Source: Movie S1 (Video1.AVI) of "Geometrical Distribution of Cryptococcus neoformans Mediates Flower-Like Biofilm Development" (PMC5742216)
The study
The authors examine how cells of the yeast Cryptococcus neoformans are arranged on a surface during biofilm formation, using electron microscopy, geometric analysis of cell positions and live time-lapse imaging.

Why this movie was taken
To follow living cells over time in a biofilm culture. Strain B3501 (serotype D, encapsulated, not a mutant) was put in glass wells in DMEM at 10^6 cells/ml for 4 h at 37°C, washed to remove unattached cells, given fresh DMEM and filmed at 37°C on an FV1000 system. Single grey-scale panel; no fluorescent marker is mentioned. The printed clock runs from about 25.5 h to 48.9 h; its zero point is not stated. Stated imaging interval 30–60 s, but many file frames are repeats, with distinct ones about 3 min apart on average. Scale bar 10 µm. The paper does not say what the small dark and larger bright round objects each are.

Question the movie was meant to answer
How do cells move, and how are they positioned relative to one another, over time in the culture?

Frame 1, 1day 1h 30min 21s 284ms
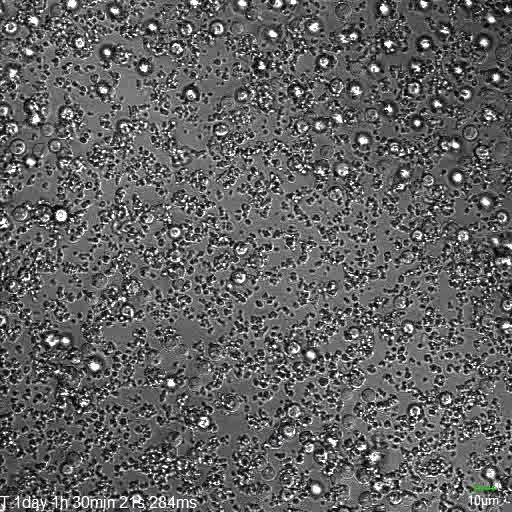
Cryptococcus neoformans is an encapsulated yeast that grows by budding and has no flagella, so its cells change position only through growth, budding, flow, Brownian jostling or pulling by neighbours and matrix. In other work, its biofilms depend on shed capsular polysaccharide, mainly glucuronoxylomannan, which binds cells to the surface and to one another. Loose cells were washed away after four hours of attachment, so the film asks whether the remaining population and its progeny stay fixed, spread or gather, and how they space themselves.

By about 25.5 h on the clock, the surface is already heavily but unevenly colonised: small bodies roughly 2 µm across form short chains and loose clusters, separated by bare patches. Scattered among them are round bodies of about 5–6 µm, the usual size of a cryptococcal yeast cell. Some are strongly refractile, probably intact cells lying slightly above the focal plane; others are pale rings, perhaps at another focus or emptied of contents. The small bodies could be small daughter cells, but they are small for this yeast, and debris or another organism cannot be excluded. Capsule and matrix are not resolved without a label, and one frame cannot separate growth from aggregation or settling.

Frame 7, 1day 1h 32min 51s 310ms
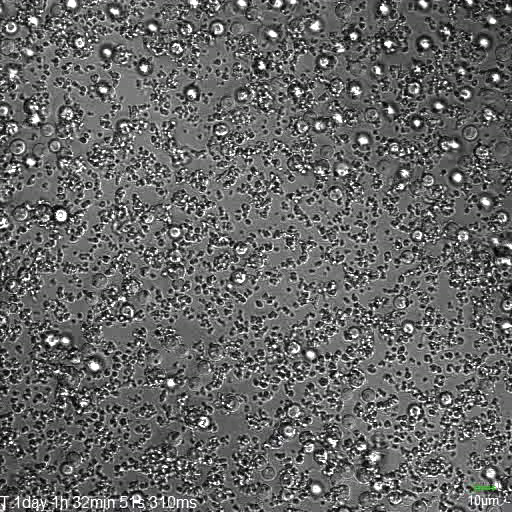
Over these two and a half minutes the colony splits into a fixed layer and a loosely held minority. Nearly all the small bodies keep their places and their neighbours, so their chains and clusters are held firmly enough, to the glass or to each other, to resist Brownian jostling. Several strongly refractile, yeast-sized bodies shift by about 1–2 µm, and one that lay against another cell moves off it by about 4 µm, while others of the same look right beside them stay put. Stage drift would have carried everything together, so this is real displacement of individual bodies.

Several of the movers go roughly the same way, which fits a weak current or a pull through shared matrix better than purely random jostling. They are probably cells sitting above the surface on slack polysaccharide tethers, or not yet attached, though no tether is visible. I can make out no budding or gain in cell number; cryptococcal doubling takes hours, so none would be expected yet.

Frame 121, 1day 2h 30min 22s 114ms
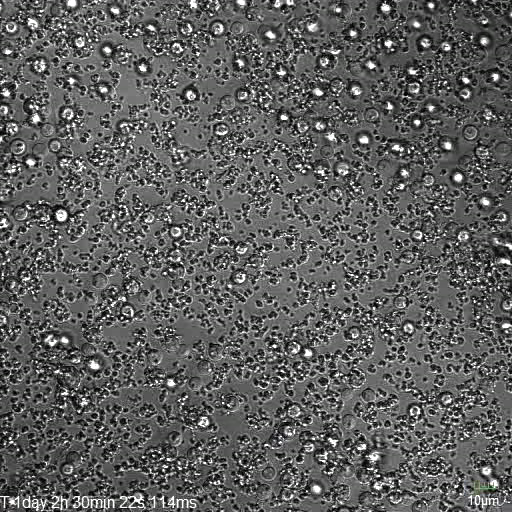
The colony keeps its two-layer behaviour for nearly an hour, and the mobile layer travels farther than one pause would suggest. The small bodies hold their chains and gaps almost unchanged, so their anchorage is durable, whereas a minority of refractile, yeast-sized bodies travel about 7–18 µm, up to three cell widths. Two of the longest runs end within 15 and 40 minutes and the cells then stay put; others start only in the last 10 to 20 minutes and still cover 8–18 µm. At least one of these late cells comes from the margin of the view beyond the crowded region.

Most of these movers head broadly the same way, which strengthens the case for an external bias such as slow convection. Their stop-and-go timing, beside neighbours that never move, suggests that adhesion decides who moves: weakly held cells slip free, drift and are caught again, probably by matrix or other cells. I see no clear budding, so rearrangement here does not depend visibly on growth.

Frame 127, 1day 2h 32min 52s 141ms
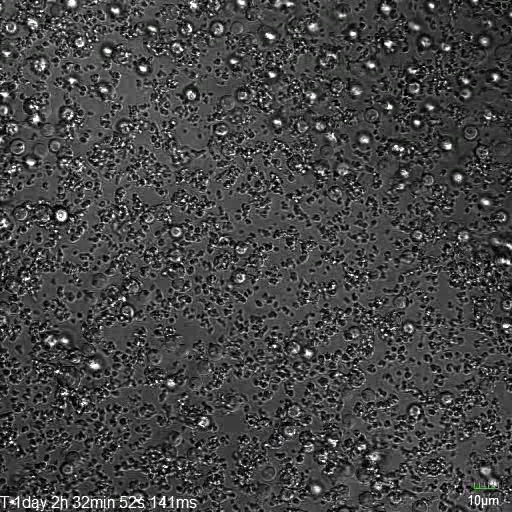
A small group of refractile, yeast-sized bodies is now moving together: at least four near neighbours each shift about 3 µm in two and a half minutes, roughly the same way and almost keeping their mutual spacing. That is just over 1 µm per minute, several times the hourly average of the earlier movers, so these bodies move in bursts. Distance alone would not exclude Brownian motion, since a free cell this size could diffuse as far, but the shared direction and spacing argue against independent jostling.

Similar bodies between and beside them stay put, as do the small bodies below. A weak current could be carrying only the unanchored cells, or a common strand of matrix could be shifting them as a unit; this movie cannot tell which, because neither flow nor matrix is visible. I see no new buds. The fading of several pale rings accompanies an overall dimming of the image, so it is not evidence of cell loss.

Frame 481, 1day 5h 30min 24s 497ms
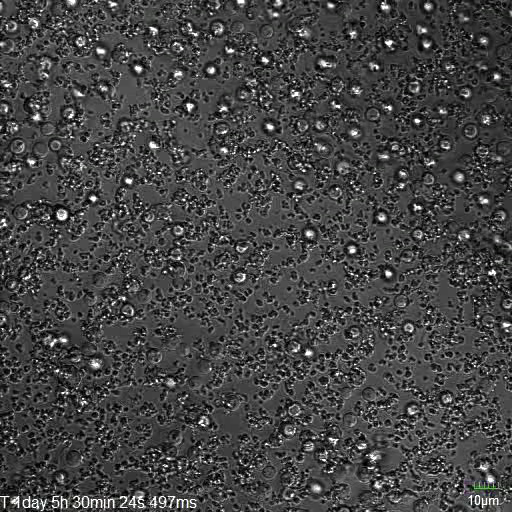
The refractile, yeast-sized cells are streaming out of the crowded region into neighbouring ground where only small bodies had been lying. Two have entered by 3 h 30 min and shift about 12–13 µm in the next half hour, in the direction the earlier movers took; by the end at least four lie beyond the old edge. Across the crowded region about a fifth of the cells shift more than 2 µm, several of them by 20–40 µm, mostly on that one heading. The first two then hold their sites, within a few micrometres, for 1.5 h, which suggests recapture on the surface.

The crowded region does not empty, because cells keep entering it across the far margin of the view, about ten more in than out. The frontier therefore fills mainly by transport, and I see no clear budding. The newcomers sit roughly 18–25 µm apart instead of clumping. In DMEM the capsules of two other strains made up about 49–61% of total diameter (PMC4791529), so a 5–6 µm body could measure 10–15 µm across with its capsule. Capsule contact could then account for much of the gap, with matrix or scattered anchoring sites as further guesses. The small bodies remain fixed.

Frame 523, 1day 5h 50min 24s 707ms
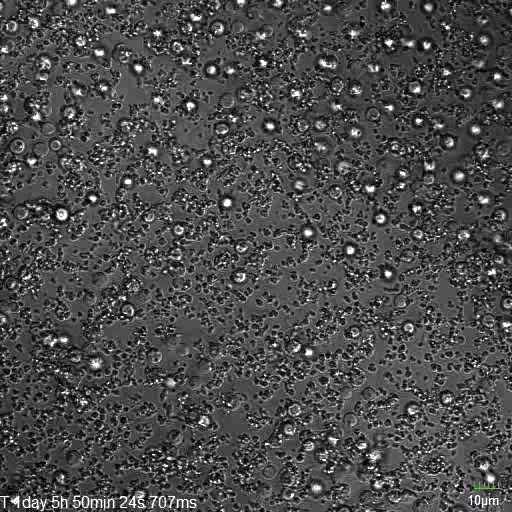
Loosely held yeast-sized cells are still moving into the ground of small bodies, now in single file. The leader travels about 23 µm in 20 minutes, a second, tentatively tracked, covers about 25 µm and a third about 18 µm, all the same way as earlier movers. The leader bursts at roughly 3 µm per minute, nearly halts between 5 h 40 min and 5 h 45 min while the second continues, then moves again. That asynchrony argues against a shared strand moving them as a rigid unit and fits a weak common bias, perhaps convection, with each cell's adhesion catching and releasing separately.

The second cell appears to brush a stationary yeast-sized cell and continue, so contact alone need not capture. The earlier newcomers shift less than about 1 µm, supporting firm recapture. The file stays about 17–22 µm apart while travelling, so the newcomers' similar spacing may come partly from staggered release rather than from anchoring sites. I see no clear budding.

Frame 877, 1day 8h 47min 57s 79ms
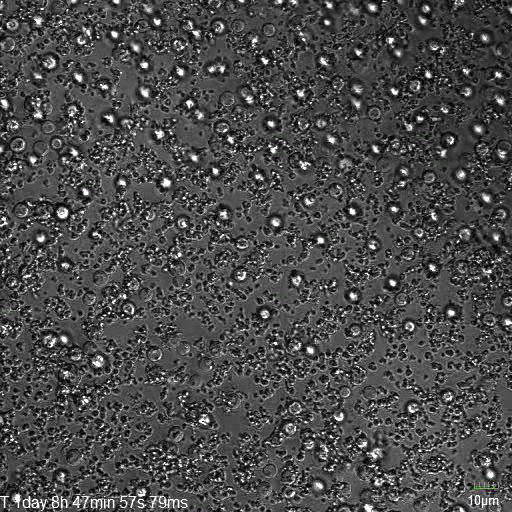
Weakly held yeast-sized cells keep colonising the ground of small bodies, so the frontier region now holds roughly half as many again, and its outer part about twice as many, as three hours ago. Advance is still stop-and-go but covers long distances: individual cells can be followed for 40–60 µm, pausing on the way, and about ten more cells enter than leave across the margin behind the crowded region, which therefore does not empty. By about 7 h 20 min three cells stand in a loose row about 21–22 µm apart, and their sites stay occupied, within about 2–3 µm, to the end.

Because spacing similar to the travelling file's persists after the row stops, settled cells may be kept apart by capsule, matrix or scattered anchor sites, though staggered arrival remains possible. Low in the field, well away from the front, a pale ring vanishes at about 8 h 43 min just as a refractile cell appears about 6 µm away. The ring has most likely slipped and changed its focus, so at least this pale ring was probably an intact cell and the apparent newcomer did not settle from above. I see no clear buds, and the small bodies remain largely fixed.

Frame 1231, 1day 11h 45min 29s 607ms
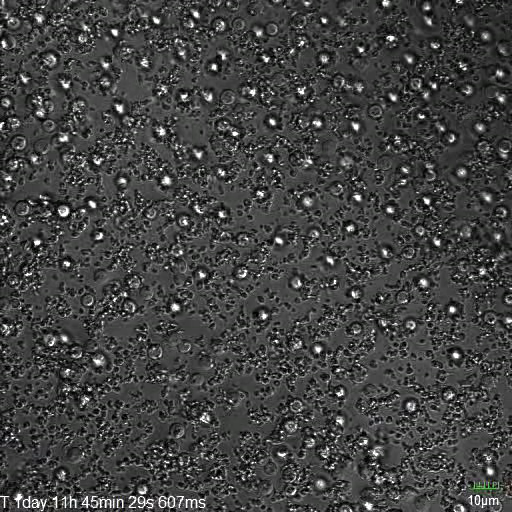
The stream of weakly held yeast-sized cells runs on and then dies down. Until about 10 h 30 min cells cross the crowded region and the ground of small bodies as before: one runs about 48 µm to become an outpost of the front and others cover 25–45 µm, nearly all the same way, with a few more entering across the margin behind them. Over the next hour the share of cells moving more than 1 µm in two and a half minutes falls from about 6–8% to about 1%. The drop is shared by crowded region and front, which favours a weakening drive or a general stiffening of attachments over chance capture of a few cells.

Until then the settled row is not permanent. About half the cells followed at the front shift more than 2 µm, and a site can be vacated and refilled: one cell leaves its place by 9 h 48 min, passes a settled neighbour, and another later stops almost where it had been. A filled site is therefore no proof of one cell's capture, and persistent spacing suggests that moving cells stop at similar distances from those ahead. I see no clear buds, and the small bodies remain largely fixed.

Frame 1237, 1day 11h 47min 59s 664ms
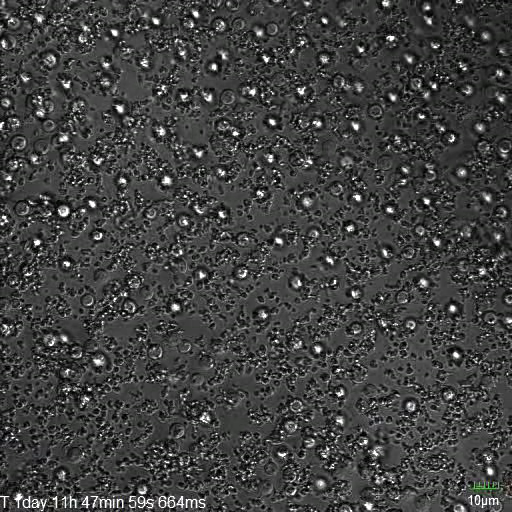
The colony is essentially at rest over these two and a half minutes. The weakly held yeast-sized cells, including those at the front, keep their sites to within about 0.5 µm, and the small bodies keep their chains and gaps. One refractile cell in the crowded region changes from a bright crescent to a more complete ring while barely shifting, probably because it tilted or rocked slightly in focus. That is not enough to call budding or release.

The stillness is informative. A free sphere of this size in watery medium at 37°C should wander several micrometres in that time, even slowed by the nearby glass, so almost all the cells in view must be held, whether by the surface, neighbours or unseen matrix. The pause continues the decline in movement over the past hour, so it is part of a general quieting and not just the gap between two bursts. It cannot show whether the driving bias has weakened or the adhesions have become strong enough to resist it.

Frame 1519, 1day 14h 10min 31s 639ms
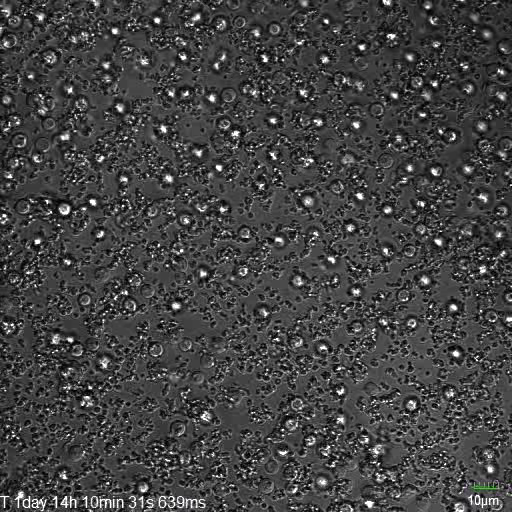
The colony has largely locked in place: over nearly two and a half hours about nine in ten yeast-sized cells, in the crowded region and at the front, keep their sites to within about 2 µm, some of which is a slight shift of the whole view. The small bodies keep their chains and gaps too. Almost no further cells arrive across the margin that had been feeding the crowded region.

What remains is local creep. Two neighbouring refractile cells and a third beside them shift about 2–3 µm the same way, between roughly 12 h 35 min and 13 h 23 min, while a pale ring among them barely moves. A few others shift 2–5 µm, without the strong common heading of earlier hours, and none makes the 20 µm runs seen near 5 h 50 min. Because supply, long runs and shared heading have all gone together, a weaker outside bias is the simplest explanation, though rarer release as matrix accumulates is also possible.

One refractile cell becomes conspicuous in the crowded region by 12 h 58 min without a traceable source, so it may have refocused. I see no clear buds, although this interval could cover a cryptococcal doubling, so growth in this layer may be slow.

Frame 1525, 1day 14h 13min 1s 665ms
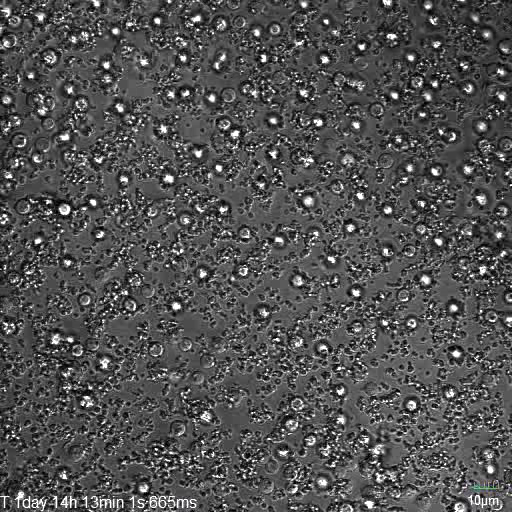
The colony stays locked in place over these two and a half minutes. Yeast-sized cells at the front and in the crowded region keep their sites to within about 1 µm, and the small bodies keep their chains and gaps. As in the earlier pause, free cells would be expected to wander further, so nearly all of these are still held, probably by the surface or by unseen matrix.

What changes is mainly how individual cells refract light. One hazy cell in the crowded region brightens into a compact refractile body without moving sideways, while several others change the shape of their bright spot. Small rocking or vertical motion on a slack attachment could do this, but a slight focus change could too, so it does not show cells arriving or dying. A small bright body beside a larger cell keeps its position; it could be a bud or merely a neighbour, and it shows no clear growth.

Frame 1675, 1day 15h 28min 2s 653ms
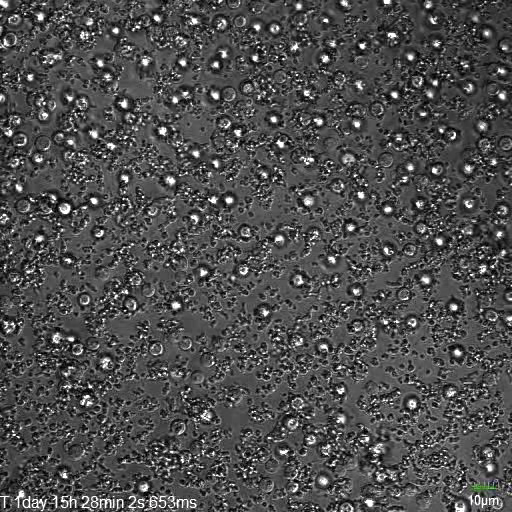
Local mobility returns, so the earlier locking was not permanent. A pale, yeast-sized ring jumps about 8 µm within the first few minutes and stops beside a refractile cell, which moves about 3 µm; both then hold. Then, between about 14 h 36 min and 14 h 46 min, at least five neighbouring refractile cells shift about 2–6 µm almost together, most of them back against the direction of the earlier stream. Two of these stand in the front row, and one ends close beside the other as a pair. The small bodies under them do not move. Release and recapture probably still operate, and the moving ring shows that pale rings are not all fixed remnants.

So brief a shift shared by several separate cells fits a short reverse disturbance of the medium, or a slack shared matrix moving as one, better than independent thermal jostling. Elsewhere some cells move 5–10 µm toward the front or sideways, at other times, so no single steady current explains the hour. A fixed tilt of the surface would not easily produce the reversal.

Two touching bodies higher in the crowded region now look more distinct, but refocusing could explain that as well as separation. The suspected bud still has not clearly enlarged, which weakens the case for active budding.

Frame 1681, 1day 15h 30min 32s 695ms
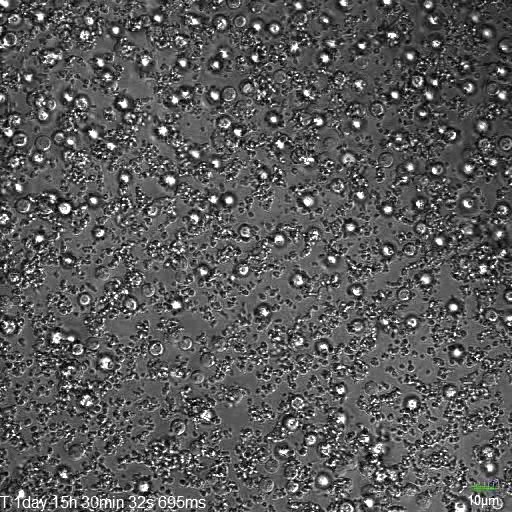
The colony is at rest again: over these two and a half minutes the yeast-sized cells, including those in the crowded region that was recently mobile, keep their sites to within about 1 µm, and the small bodies keep their chains and gaps. The local mobility of the previous hour therefore looks episodic, with cells held between moves, probably by the surface, neighbours or unseen matrix. This pause is too short to show whether such moves are becoming rarer.

Several refractile cells change the shape of their bright spot or gain a darker surround without moving sideways. They may be rocking or bobbing slightly on compliant attachments, but a small focus change would look the same. Contacts between neighbouring cells are neither clearly made nor broken. I see no new buds, though this interval is far too short to test growth.

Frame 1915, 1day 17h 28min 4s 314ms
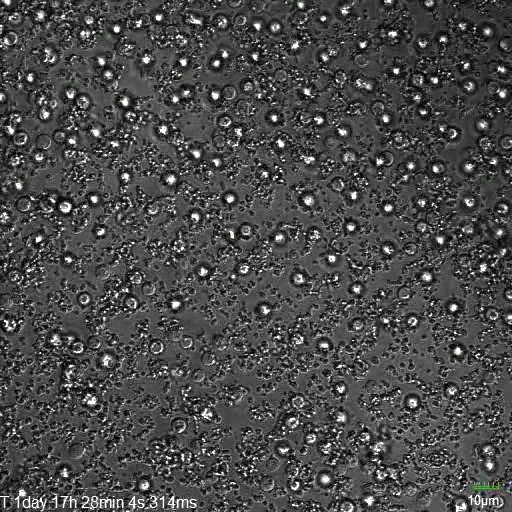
Weakly held yeast-sized cells in the crowded region begin moving again, mostly after about 16 h 10 min, while most settled front cells and the small bodies stay within about 1 µm of their sites. At least five traceable refractile cells there shift roughly 6 to 14 µm in much the same direction, toward the front. One passes along the edge of a pale ring without moving it; another emerges from a neighbouring cluster, reaches a second pale ring, slides along its rim and stops there. Contact alone again need not capture a cell. The shared heading revives the idea of a weak common bias, which the mixed directions of two hours ago had weakened.

At the front, one member of a close pair leaves its stationary partner. It creeps at first, then travels about 12 µm between roughly 17 h 6 min and 17 h 20 min on a different heading, about 18 µm in all, and stops beside another stationary cell. That acceleration would fit gradual loosening followed by release of an adhesion, probably in matrix, and then recapture by a neighbour, but a locally stronger flow is possible. I see no clear buds.

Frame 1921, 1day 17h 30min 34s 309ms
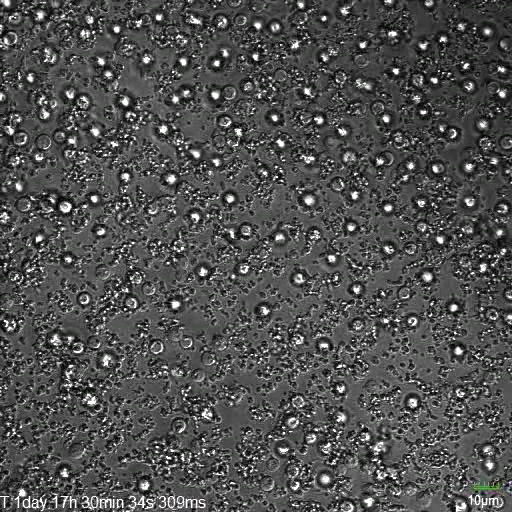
The colony pauses again over these two and a half minutes: almost all yeast-sized cells, including those in the recently mobile crowded region, keep their sites to within about 1 µm, and the small bodies keep their chains and gaps. Refractile cells resting against pale rings also keep those contacts. Cells that had moved several micrometres in the previous hour are therefore probably held once more by the surface, neighbours or unseen matrix, although a lull in the driving force between bursts would look the same.

One possible exception lies among the small bodies, away from the crowded region: a refractile cell loses its bright appearance, and a bright body now lies about 3 µm farther along. This could be a short slip, but defocus of the cell beside an existing cluster is an alternative. Elsewhere, altered bright spots without lateral movement fit slight rocking or a small focus change. I see no new buds, and the interval is too short to judge growth.

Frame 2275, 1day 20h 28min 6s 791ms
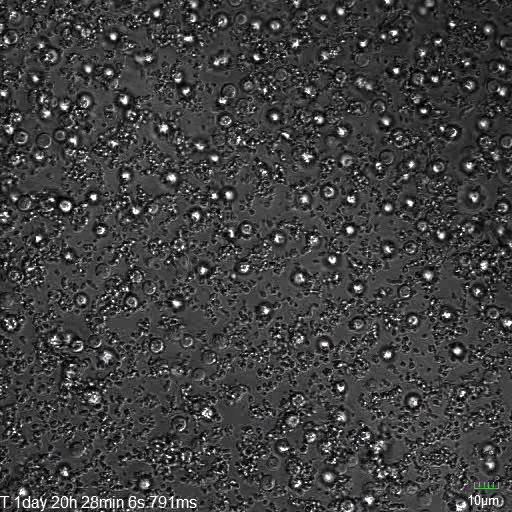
Long runs by weakly held yeast-sized cells return, so immobilisation was not permanent. Until about 19 h 28 min the changes in the crowded region are mostly local: one cell slips about 4 µm along the edge of a pale ring by 18 h 58 min, and another creeps about 6 µm sideways. Then, within half an hour, several cells go almost at once. Two nearby cells, followed step by step, run about 20 µm each in the usual direction, one moving almost into the space the other left. Another, low in the field and far from them, jumps about 16 µm from a cluster on the same heading.

A fourth cell glides in toward the front, touches a settled cell, and within minutes one of the two stands about 16 µm farther on, in a gap at the front, while the old site stays filled. Either the newcomer passed by or it displaced the resident. Near-synchronous departures in separate places on one heading favour a brief rise in a shared bias, perhaps convection, over independent loosening. Afterwards they stop again. About three quarters of the front cells stay within about 2 µm overall, and the small bodies hardly move, so adhesion still decides who moves. I see no clear buds.

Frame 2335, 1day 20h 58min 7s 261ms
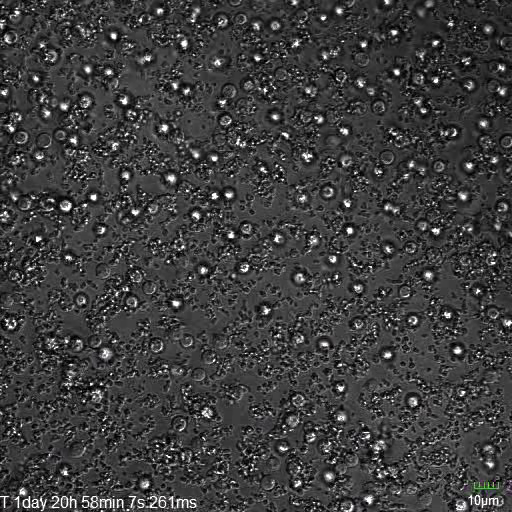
The crowded region returns to short, unsynchronised moves, so the burst of long runs before 20 h did not persist. One refractile, yeast-sized cell closes about 7 µm on a stationary neighbour: roughly 3 µm by 20 h 38 min, a ten-minute pause, then the rest, ending in apparent contact. The neighbour barely moves, so these cells are not drawn together equally; weak adhesion or tether slip in the mover is probable.

Another refractile cell slides about 6 µm off a pale ring that stays put, mostly after 20 h 33 min. They probably overlapped at different heights; mother–bud separation is possible, but I saw no bud form. A third, with a broad surrounding halo, holds until about 20 h 43 min, then moves 4–5 µm. The halo may be defocus, so it cannot be read as capsule. These movers share a heading, while one nearby creeps into a small-body cluster at an angle. Front cells and small bodies remain anchored.

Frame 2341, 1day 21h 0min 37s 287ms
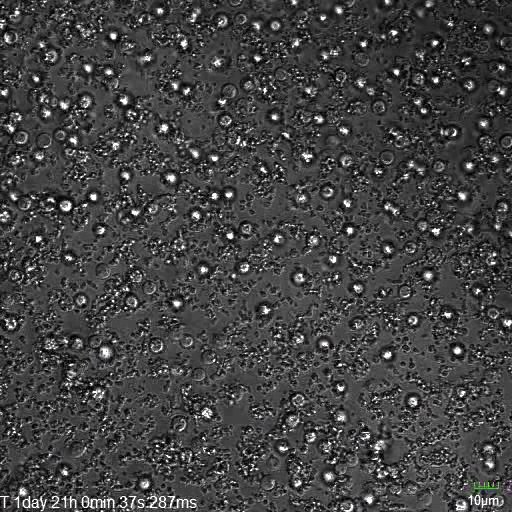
The colony is paused again: over these two and a half minutes the yeast-sized cells, including those in the recently mobile crowded region, keep their sites to within about 1 µm, and the small bodies keep their chains and gaps. Most of the short-interval comparisons, including all those since about 11 h 45 min, have caught such pauses, although the longer intervals contained moves. Even loosely held cells therefore probably spend most of their time caught, with brief slips between, rather than drifting slowly throughout.

Close pairs in the crowded region also keep their spacing and orientation, so neither partner is pulling away or swinging around the other. That fits mutual adhesion, but two cells anchored separately to the surface or matrix would look the same. Changes in some cells' bright spots without sideways movement fit slight rocking or refocusing. I see no new buds, and this interval is too short to judge growth.

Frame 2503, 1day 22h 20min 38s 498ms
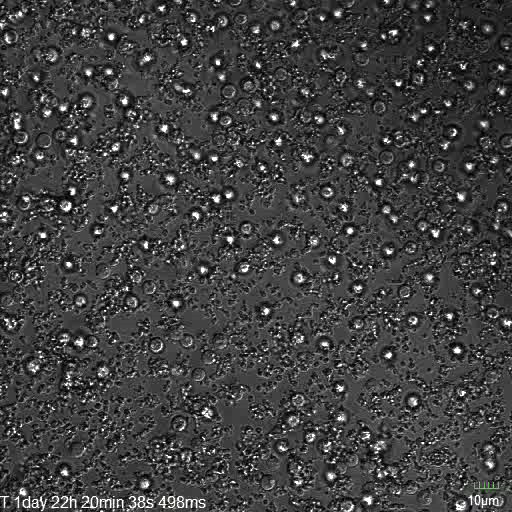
Two separate groups of yeast-sized cells break loose in turn and are held again. Low in the field, well away from the crowded region, a loose group rearranges within about 15 minutes of 21 h. One rough-looking cell or clump slides about 12 µm out of its cluster, a pale ring shifts about 7 µm and another cell moves in about 10 µm beside it, not all the same way; the new arrangement lasts for over an hour. Cells farther away do not jump then, so a local failure of adhesion or a local flow disturbance fits better than a field-wide current.

Between about 22 h 1 min and 22 h 16 min three cells at one side of the front also move together, by about 10–15 µm, largely sideways to the usual heading. One of them skirts a large stationary cell without shifting it. So even long-held front cells can be released, and in near synchrony, while settled neighbours within 15 µm stay put. In the crowded region several tentatively tracked cells slip about 7–12 µm at different times, mostly toward the front. An elongated refractile body there resolves into two adjoining cells by 21 h 40 min; rotation, refocusing or late mother–bud separation are possible, but I saw no bud grow. Most other front cells and the small bodies stay anchored.

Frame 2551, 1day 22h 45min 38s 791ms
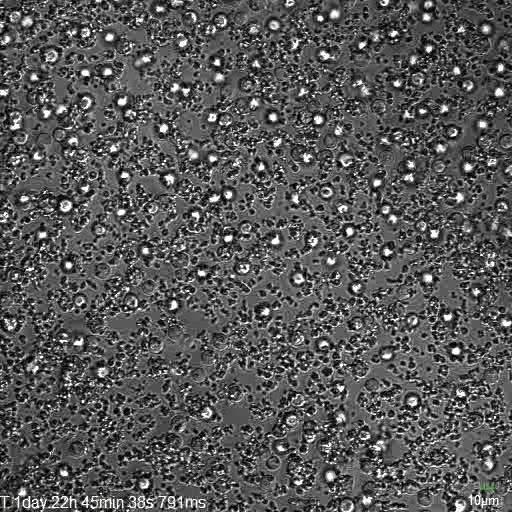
The colony stays held while the view into it changes. Most refractile, yeast-sized cells keep their sites to within about 1 µm, some of it a common shift of the whole view, and the bare gaps between small bodies persist. One clear exception is the cell that had been skirting the large stationary cell near the front; it slips on by about 5 µm. A few cells in the crowded region end about 2–3 µm away; these may be short slips, but they are hard to separate from refocusing.

Between about 22 h 40 min and 22 h 46 min the small bodies stand out across the whole field as dark, sharply edged bodies, while many pale rings lose their outlines together. So broad and sudden a change fits a focal shift, not multiplication of the small bodies or lysis of the rings, and suggests the two lie at different heights in a layered deposit. A few newly distinct rings can likewise be refocused cells, so a cell that merely appears in view need not have settled there. I see no clear buds.

